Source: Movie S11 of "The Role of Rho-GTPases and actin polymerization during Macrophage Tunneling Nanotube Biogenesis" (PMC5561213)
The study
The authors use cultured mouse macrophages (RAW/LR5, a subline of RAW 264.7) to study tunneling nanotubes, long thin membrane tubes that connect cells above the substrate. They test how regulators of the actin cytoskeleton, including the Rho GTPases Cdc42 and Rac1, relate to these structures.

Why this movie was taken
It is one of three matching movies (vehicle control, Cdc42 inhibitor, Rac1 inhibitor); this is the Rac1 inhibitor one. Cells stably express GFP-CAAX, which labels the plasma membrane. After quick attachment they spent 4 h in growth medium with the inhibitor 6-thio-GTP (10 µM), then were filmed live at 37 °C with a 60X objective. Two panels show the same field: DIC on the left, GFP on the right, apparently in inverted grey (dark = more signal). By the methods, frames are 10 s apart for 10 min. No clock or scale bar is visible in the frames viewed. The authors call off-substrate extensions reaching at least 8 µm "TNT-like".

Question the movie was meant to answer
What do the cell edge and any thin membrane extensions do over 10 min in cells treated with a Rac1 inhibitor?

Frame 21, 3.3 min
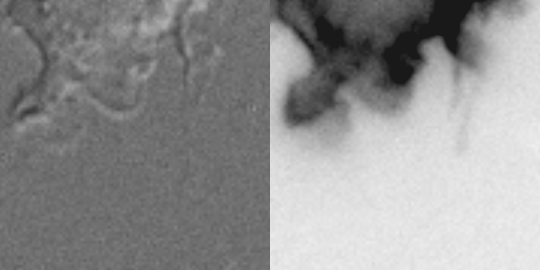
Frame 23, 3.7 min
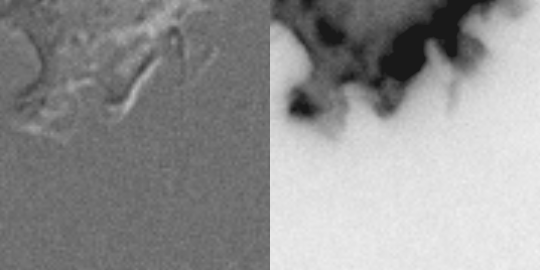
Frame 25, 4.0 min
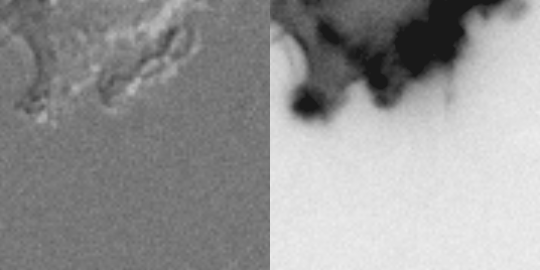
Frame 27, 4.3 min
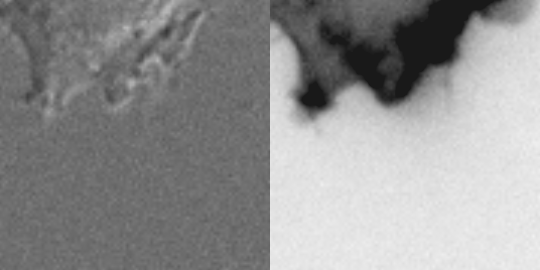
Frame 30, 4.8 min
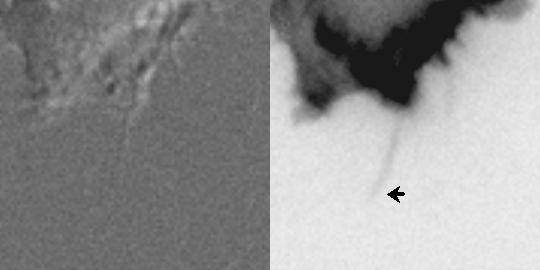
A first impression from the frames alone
The TNT-like process emerges from a ruffle that has just folded shut. Seen: the wedge folds around a paler pocket (4.0-4.3 min). As the pocket fills with dense GFP-CAAX, a detached distal segment appears beyond it (4.5 min) with a faint DIC line leading back to a ridge. By 4.8 min a continuous process joins the wedge tip. Established: RAW macrophage ruffles can carry actin-rich tent-pole struts. Inference: when the veil between struts collapses or is taken in, a surviving strut could be left as a long free tube. That would make ruffle failure a route to TNT precursors, distinct from de novo filopodium growth or drawing-out between separating cells. The distal part being seen first means the process was probably already partly formed out of focus, so the order of events is uncertain.

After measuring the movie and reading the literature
Long cell thread appears beside a folding ruffle
In one event, a long thin thread comes into view beside a cell-edge fold that is thickening; it is already about 4 micrometres long when first seen and a similar thread was sweeping nearby earlier, so it may have moved into focus rather than been left behind by the fold, but one focal plane cannot settle this.

The test that would settle the origin of this thread, a volume or unbroken tracking through frames 23-27, cannot be run on this single-plane movie. What follows concerns 1 event in 1 cell.

What is seen is real. Between 4.2 and 4.5 min the central wedge thickens around a paler pocket; at frame 28 an isolated piece of thread appears beyond it, and by frames 29-30 the thread nearly joins the wedge. DIC shows a line at frame 28 at more than twice the empty-area null. The cell is clipped at the display floor, so "dense GFP-CAAX" is not a measurement, and a pale sliver outlasts the thread's appearance, so "folded shut" is too strong.

The proposed cause is not supported, though not excluded. Using the Fig 4a scale bar, the thread reaches 4.1 um from the cell when first seen, within one 10 s interval, then lengthens to 10 um at about 7 um/min. The isolated look returns in two later frames of the formed thread (36-37), so it need not mean birth. Haze beyond the flank rises from 14 to 21 grey levels before frame 28 and falls as the thread sharpens. At frames 20-22 a 3-7 um thread sweeps toward this spot and is lost at frame 23. The likeliest account is a waving process that came into focus and then lengthened.

Against that reading: it does go on lengthening; the earlier thread's apparent length changed at about 11 um/min, which weakens the rate argument; the haze may be the lifted ruffle and is only a modest rise in the shell measure; identity across five frames is a guess; and rapid growth remains possible.

A ruffle lies near a new thread in 2 of 3 testable other movies: DMSO control S9 and untreated S8, but not S10, where the lobe becomes dense as the thread vanishes. So the association is not confined to Rac1 inhibition. It is weak: by eye, 3 of 4 folds in S11 gave no long thread, no random-site baseline was run, and the movies were chosen because they show threads.

The paper shows this thread in Fig 4a as a protruding TNT-like precursor, without the ruffle or the earlier sweep. Poles within collapsing ruffles of RAW264.7 cells, and a continuum with filopodia, are published; so is filopodial sweeping. Only a pole surviving collapse to become a TNT precursor was not found in print; it is untested here.

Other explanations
R1, first reader's: a strut left free as the veil collapses (about 15%). For: timing and place; a ruffle precedes the thread in S8 and S9 too; threads flank a fan-shaped ruffle at f19-22; tent poles are known in RAW264.7. Against: no strut is resolved inside the fold; the process appears while the fold is still thickening; by eye 3 of 4 folds in S11 yield no long thread (wedge-tip ring f6-13, left lobe f20-27, left lobe f55-61; supplied frames). With n = 4 unblinded, this does not exclude it. Needed test, not possible here: volumes tracing the strut through collapse.
R2, fast de novo filopodial growth between f27 and f28 (about 18%). For: it does lengthen afterwards; no thread is detected at f23-27. Against: needs about 24 um/min; the detached look and haze suggest focus.
R3, drawn out between separating cells (about 2%): no partner at the tip in the field.
R4, display artefact, glare or arrow overlay (under 3%): DIC shows the line without arrows. Clipping does prevent reading 'dense' as membrane accumulation.
R5, ruffling and thread emergence merely coincide: compatible with the best explanation and R2. Ruffles are frequent at these edges; a matched random-site baseline was not run, so precedence by a ruffle is weak evidence.

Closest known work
Nearest opened: PMC8375126 (LLAMA; passages opened): lattice light-sheet of LPS-treated RAW264.7 shows filopodia-like tent poles embedded in ruffles; in 9 of 10 sampled events the pole pair twisted during or after collapse of the connecting ruffle, and in 5 of 10 the poles appeared in the terminal closing phase; the abstract reports continuity between tent-pole ruffling, wave-like ruffling and filopodia. Same: cell line and thread-ruffle association. Differs: volumes, LPS, no claim in the passages read that poles become long free TNT precursors. Left as new, and untested: only that last step.
PMC8355319 (passages opened): macrophage macropinosomes mostly close by ruffle collision; discusses the tent-pole model; no free tube in those passages.
PMC8960877 (passages opened): filopodia sweep, rotate, bend and coil in 3D; cites macrophage filopodial sweeping. Covers the best explanation.
PMC5180355 (abstract opening only): filopodia versus TNT regulation.
PMC13105407 (passages opened): TNT formation review; its ruffle passage concerns PIP3 in HeLa ruffles, not origin from ruffles.
Condon et al. 2018 JCB, original tent-pole paper: could not be opened, known only through the citing papers.

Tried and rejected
Pocket segmentation: only f27 gave enclosed pockets, because clipping destroys contrast. Shell halo: sensitive to mask shape and threads crossing the shell, so replaced by fixed boxes; it shows the same peak at f25-28 but on a high earlier baseline. The 21-point haze at f22 is the sweeping thread crossing the box and is not counted. The left control box is not a flat control: ruffles take it to 16 at f21. The tip-zone box contains the process and its arrow overlay, so was not used. Identity tracking across f23-27: no ridge to link, left as inference. Not run: random-site baseline for ruffles, repeat or blinded tracing, the same length and haze measures in S8-S10.

